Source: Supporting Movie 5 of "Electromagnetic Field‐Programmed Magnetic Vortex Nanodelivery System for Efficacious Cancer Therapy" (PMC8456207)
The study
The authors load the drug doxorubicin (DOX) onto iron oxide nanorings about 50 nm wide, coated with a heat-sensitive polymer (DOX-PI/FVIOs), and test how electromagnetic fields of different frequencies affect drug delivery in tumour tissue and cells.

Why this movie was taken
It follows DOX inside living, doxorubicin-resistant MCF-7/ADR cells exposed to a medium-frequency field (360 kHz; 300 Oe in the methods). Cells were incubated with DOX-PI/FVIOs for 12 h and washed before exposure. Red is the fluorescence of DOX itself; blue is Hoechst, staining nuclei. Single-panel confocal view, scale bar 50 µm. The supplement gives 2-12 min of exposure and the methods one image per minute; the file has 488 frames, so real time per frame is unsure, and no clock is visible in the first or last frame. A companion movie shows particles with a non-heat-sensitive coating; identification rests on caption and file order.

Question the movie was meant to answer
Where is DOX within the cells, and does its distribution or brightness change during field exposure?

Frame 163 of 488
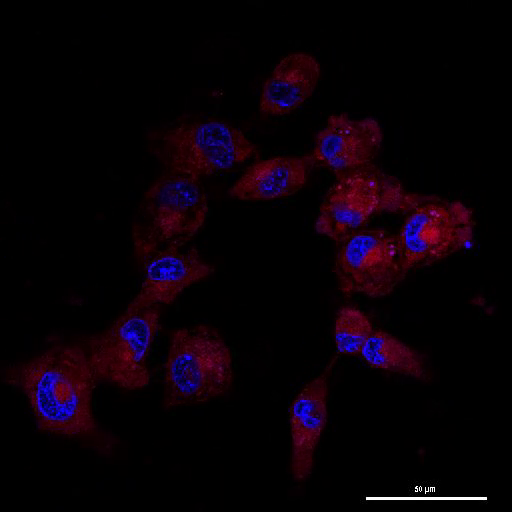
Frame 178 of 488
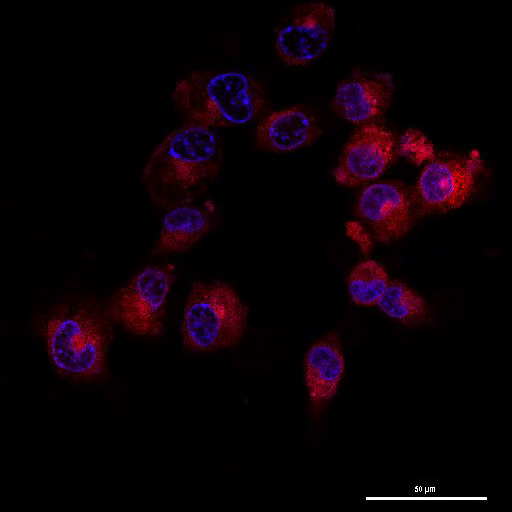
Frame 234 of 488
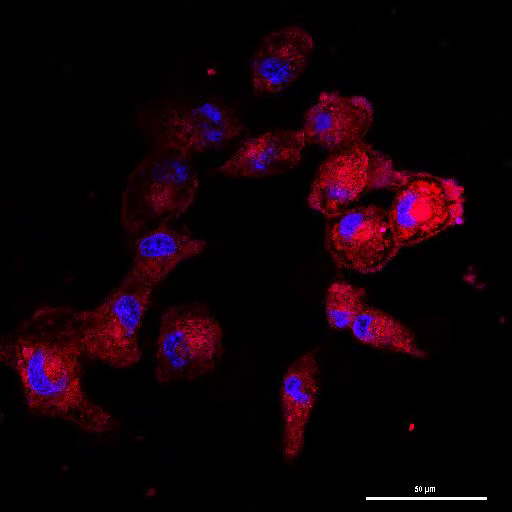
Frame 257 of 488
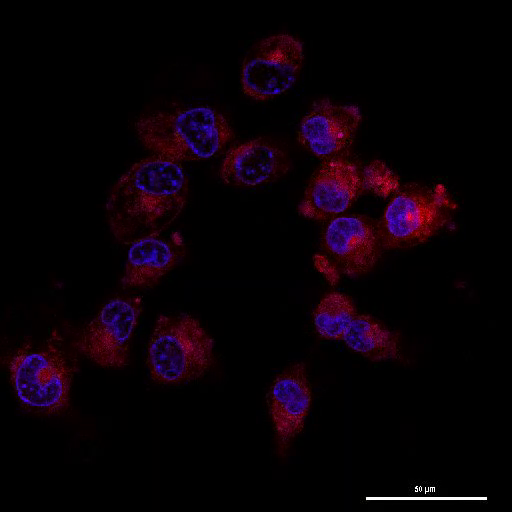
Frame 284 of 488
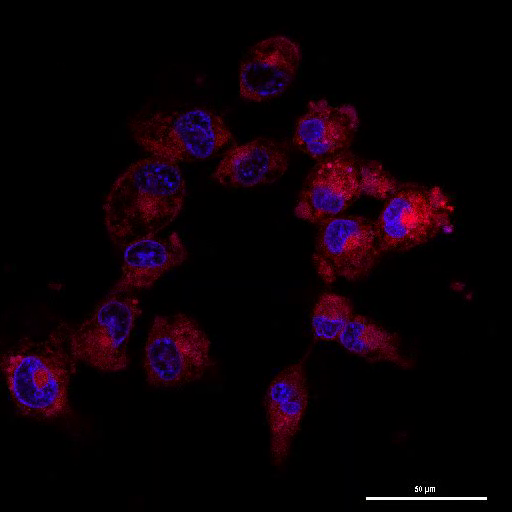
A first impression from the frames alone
Nuclear DOX rises in two steps, each larger than the cytoplasmic rise, and is then retained. Seen: nuclei look DOX-poor through frame 163, carry DOX by 167, and gain again between 305 and 307. At matching sections the notes measured about threefold nuclear against 1.5-fold cytoplasmic gain at the first step, and about threefold against twofold at the second. DOX then persists in nuclei through many focal levels and follows Hoechst rims and spots. Established: DOX intercalates into DNA, and drug freed from endosomes can reach chromatin. Inference: two rounds of carrier unloading or endosome escape, perhaps separate field exposures, would give a stepwise rise. Both steps coincide with a field shift, grainier DOX and weaker Hoechst, so entry itself was not filmed and altered acquisition may exaggerate it.

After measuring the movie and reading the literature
Nuclear drug jumps coincide with imaging changes
Red drug signal in cell nuclei jumps twice relative to the rest of the cell, clearly the first time and less clearly the second, but each jump falls between two consecutive frames where the picture shifts and becomes several times noisier, so the movie cannot show two bursts of drug entry.

This movie cannot show when or how doxorubicin enters nuclei, because the tests that would decide it (fixed settings, field-on times, an unexposed control, a Hoechst-only control) are missing. What it does show is a nuclear signal that jumps at two cuts in the imaging.

Early on the nuclei are dark and the cytoplasm red; later the nuclei are red. Both changes fall between consecutive frames, 163/164 and 305/306, where the field and section also shift. In matched sections the first jump raised nuclei 2.3-2.55-fold against 1.6-1.74 for cytoplasm, favouring the nucleus in 12-13 of 14 nuclei; the second gave 2.7-2.8 against 2.2-2.4, in 13-14 of 14-15.

I then asked how often focus alone would do this. Within continuous blocks the nucleus gained on the cytoplasm in only 23 of 71 section pairs, with ratios of 0.80-1.19. Across the first jump it gained in 33 of 33 pairs (1.36-1.69). Across the second it gained in 32 of 37, but the range, 0.83-1.51, overlaps the null. The first step is therefore firm and the second weaker. All come from one field, and pairs share cells.

The image grain changes at both steps, 2 of 2: red noise rises 6.1- and 4.7-fold, blue 2.05- and 5.8-fold, while nowhere else exceeds 1.6-fold. Drug movement should not roughen the Hoechst channel. I infer that settings or averaging changed; which one is untested.

Whether drug also entered is unresolved. One brightness curve cannot explain the nuclear excess, which argues against a simple gain change. But the excess follows each cell's Hoechst (partial rho 0.68 at step 1, 0.43 at step 2) more than its cytoplasmic red (0.24 and 0.07). Hoechst leaking into a turned-up red channel predicts that; drug bound to DNA can too. The companion movie shows no step, but no noise change either, so it is not a matched control.

The paper already reports the rise. Fig. 3D plots nuclear DOX near 3, 10, 90 and 89% at 6, 8, 10 and 12 min, and Fig. S9C,D shows separate end-point images favouring this carrier. The passages read describe one 10-min exposure and no constant-settings statement. Lysosome-to-nucleus DOX release is known with a chemical trigger (PMC5261000).

Some real entry in the gaps is about as likely as not; two rounds of unloading are about 5% likely. What remains is a caution about this movie, for this field only.

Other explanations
Probabilities overlap, since causes can add.
1. Some genuine net nuclear DOX entry in the unfilmed gaps: about 50%. For: step 1 above every null pair; Fig. S9C,D; Fig. 3B in vitro release rising between 6 and 8 min. Against: no increase within any of 4 tested blocks (23 of 71 pairs above 1); weak dependence on cytoplasmic red.
2. Hoechst leakage as main cause of the N/C rise: about 40%. For: partial correlations above; Hoechst-like red texture grows 2 -> 16 and 9 -> 49 units only across joins. Against or inconclusive: blue jumps alone at 285 and 350 leave red unchanged, but could be blue-gain changes; single-pair correlations at step 2 vary, 0.01-0.64; DNA-bound drug gives the same pattern.
3. Section or pinhole change as main cause: about 15%, more for step 2. For: refocusing inside a block raised N/C in 13 of 15 nuclei (206/232; 430/470); join 234/235 gives up to 1.38. Against: within-block range stops at 1.19, below all step 1 pairs.
4. Uniform gain, offset or gamma change alone: under 5%; fails the equal-brightness test.
5. Two separate rounds of unloading or endosome escape: about 5%. No test for it exists in the file.

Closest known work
Nearest: PMC8456207 (opened; the source) reports and plots the same nuclear rise in the same cells. Left over: that both jumps sit on acquisition changes, a caution and not new biology. PMC5261000 (opened, passages): lysosomal DOX moves to nuclei after chemical permeabilisation in P-glycoprotein-expressing cells, seen at 30 min; not magnetic, not stepwise. PMC6215271 (opened, passages): field-triggered DOX release in cells, endosomal DOX; no stepwise nuclear movie in passages read. PMC3445590 (opened, passages): intensity alone is hard to use for DOX quantification; lifetime differs between nucleus and cytoplasm. PMC9582775 (opened, passages): DOX vortex nanorings under an alternating field; no nuclear time course in passages read. PMC4612315 (abstract only): laser rupture of vesicles redistributes DOX.

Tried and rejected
First script failed on memory. A check's unmatched series was used only for shape. Pair 162/230 averaged across the join and was replaced. Uniform gain/gamma rejected as sole cause. My earlier statement that step 2 simply holds was narrowed after the null test: its range 0.83-1.51 overlaps the null 0.80-1.19. Against my artefact reading: step 1 exceeds all 71 within-block pairs, and the nuclear gain is not one brightness curve. Matched pairs were filtered by Hoechst similarity (above 0.92), which leaves some section mismatch. The paper's 90% does not match integrated nuclear red by my rough masks (56-61%); a positive-pixel threshold gives 14 -> 90%, but that threshold is mine and the resemblance is speculation. Compression affects noise estimates, yet no other transition comes near those at the joins.

